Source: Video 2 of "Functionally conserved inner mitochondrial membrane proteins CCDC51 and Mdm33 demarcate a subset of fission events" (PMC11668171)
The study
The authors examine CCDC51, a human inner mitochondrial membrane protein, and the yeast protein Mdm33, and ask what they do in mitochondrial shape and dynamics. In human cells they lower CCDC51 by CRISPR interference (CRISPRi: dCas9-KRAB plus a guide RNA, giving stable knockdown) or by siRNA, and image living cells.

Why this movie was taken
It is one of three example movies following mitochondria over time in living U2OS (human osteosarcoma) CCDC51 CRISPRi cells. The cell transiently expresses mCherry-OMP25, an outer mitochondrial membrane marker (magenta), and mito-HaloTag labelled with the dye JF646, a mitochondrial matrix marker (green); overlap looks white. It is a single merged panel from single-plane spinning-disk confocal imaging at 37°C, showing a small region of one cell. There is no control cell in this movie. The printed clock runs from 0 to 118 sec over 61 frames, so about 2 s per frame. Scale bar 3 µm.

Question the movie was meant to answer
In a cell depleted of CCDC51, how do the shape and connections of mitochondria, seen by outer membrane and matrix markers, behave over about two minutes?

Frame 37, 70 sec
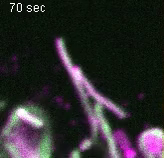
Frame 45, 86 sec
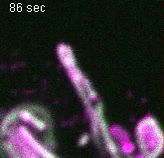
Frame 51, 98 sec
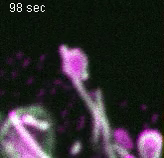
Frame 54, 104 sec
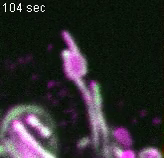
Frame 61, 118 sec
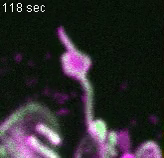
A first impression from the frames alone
Two apposed tubules turn into a round body with OMP25 across it and matrix confined to its edge, within a few seconds. Seen: the thick paired end bulges, matrix-bearing prongs splay apart with OMP25 between them, and by 94 s one body about 1 µm wide has a matrix rim and low central matrix. It persists to 118 s. Established: outer membrane fusion by mitofusins and inner membrane fusion by OPA1 are separable steps. Inference: the outer membranes may merge while the matrices stay apart, or inner membrane and matrix may fail to fill a widened outer envelope, so the body would be an outer membrane sheet webbing two matrix tubes. One tubule flattening beside the other is a real alternative. The movie catches the formation of a shape otherwise seen only as already present.

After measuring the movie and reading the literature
Two mitochondrial tubules form one flat rimmed body
In one human cell depleted of CCDC51, two thread-like mitochondria that lie together for about 25 seconds become one round body whose matrix dye is concentrated at the edge; the source paper itself shows this single event and calls it formation of a lamellar mitochondrion by apparent fusion.

Mitochondria in CCDC51-depleted cells often look like flat plates, with the soluble interior (matrix) pushed to the edge. The proposal was that when two threads meet here, their outer membranes merge while their matrices stay apart. The tests that would decide this, content mixing, an inner membrane marker in the same cell, and a volume image, cannot be run on this movie.

The event is real, in one cell, once. The short tubule touches the long one at about 68 s and slides along it, and the two form a thick bright pair until about 86 s. By 94 s there is one body about 1 µm wide. Central matrix signal relative to the rim falls from 1.62 to 0.56, and ends at 0.45, while the outer membrane marker stays even or slightly brighter in the middle. The ring persists in 13 of 13 remaining frames. Channel shift, repeated frames and clipping do not explain it.

The pale centre does not mean unfused matrices. It is present in both other knockdown movies opened. In Video 1 such a body gives way to a plain tubule within two frames, and another forms later; in Video 3 one divides and both parts keep it. Formation from two clearly free tubules was seen in neither. The paper shows an inner membrane marker across such bodies, which speaks against a bare outer membrane web.

I favour joining of the two tubules followed by flattening, at about 75%, of which 12 points is outer-membrane-only joining. Overlap without fusion keeps about 20%, artefact or another cause about 5%. Several measurements do not help this reading. The matrix total drops 15-28% while outer membrane signal drops 3-13%, so pooling alone does not account for it. The colour difference between partners was too variable to test mixing. The rim has no gap of 200 nm or more, but a simulated gap of 80 nm is nearly invisible, so a septum is not excluded. Cause, and any link to CCDC51, are untested, and there is no control movie.

The source paper already displays this event: Fig. S1E, middle row, shows these two tubules and its legend says formation of a lamellar mitochondrion via apparent fusion. Outer-only fusion is known from isolated yeast mitochondria (PMC4929004), and similar discs arise from single uncoupled tubules (PMC5762872). What is left is a time course and an open question that photoactivation would settle.

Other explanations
1. Outer membranes merged, inner membranes and matrices still separate (the first reader's idea): about 12%, inside the 75% above. For: OMP25 fills between prongs at frame 48; intermediates of this kind exist in isolated yeast mitochondria (PMC4929004); the rim test cannot see a thin septum. Against: the pale centre that prompted it is present in bodies with no two-tubule history in view (Videos 1 and 3); in the source TIMM50 spans such bodies, against a bare outer membrane web.
2. One tubule flattens while the other lies over it, without fusion: about 20%. For: single plane; the totals do not separate it from fusion; short prongs persist around the rim. Against: no doubled crossing line of matrix after frame 49, even OMP25, stable for 24 s.
3. Focus change, channel shift or clipping, or rounding from lost membrane potential: about 5% together. Against: neighbours stay sharp, shift 1 px or less, shape persists; the CCCP discs of PMC5762872 arise from single tubules. No membrane-potential readout exists here.

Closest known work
PMC11668171 (source; passages opened; nearest): same event, markers and reading of apparent fusion. Left as new: only the frame-by-frame time course and the unproved question of outer-only joining.
PMC4929004 (opened): outer membranes fused with inner membranes apposed, in isolated yeast mitochondria; same proposed intermediate, but in vitro and not a sheet.
PMC5762872 (opened): CCCP makes discs or indented spheroids with thin central matrix, by live imaging and volume EM; similar look, but from single mitochondria without fusion.
PMC4680886 (search result only): yeast Mdm33 and inner membrane homeostasis.
PMC10998583 (search result only): tension decouples outer and inner membranes during fission.

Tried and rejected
Native matrix/OMP25 ratio as a mixing test: before contact the long tubule was about 0.68-0.84 and the short one 0.60-0.66, but local strips varied as much (long tubule 0.58-0.93, short arm 0.62-0.79, stem 0.63-0.85, new tail 0.44-0.58), so it reports nothing. Signal totals cannot separate fusion from overlap, and matrix loss is unexplained. Rim-gap test: passed in 13 of 13 frames, but the simulation shows it is blind below about 150 nm, and even the undivided Video 3 body scores 0.40-0.61, so rim unevenness is no evidence of a seam. Core/rim control: Video 1 bodies 0.53-0.87 against 1.53 once a tubule, Video 3 bodies 0.43-0.63; it failed on the main movie's right-hand body in frames where it was off-centre or cut by the edge (2.20, 1.07). Searches for half-fused lamellae in cells found no closer case.

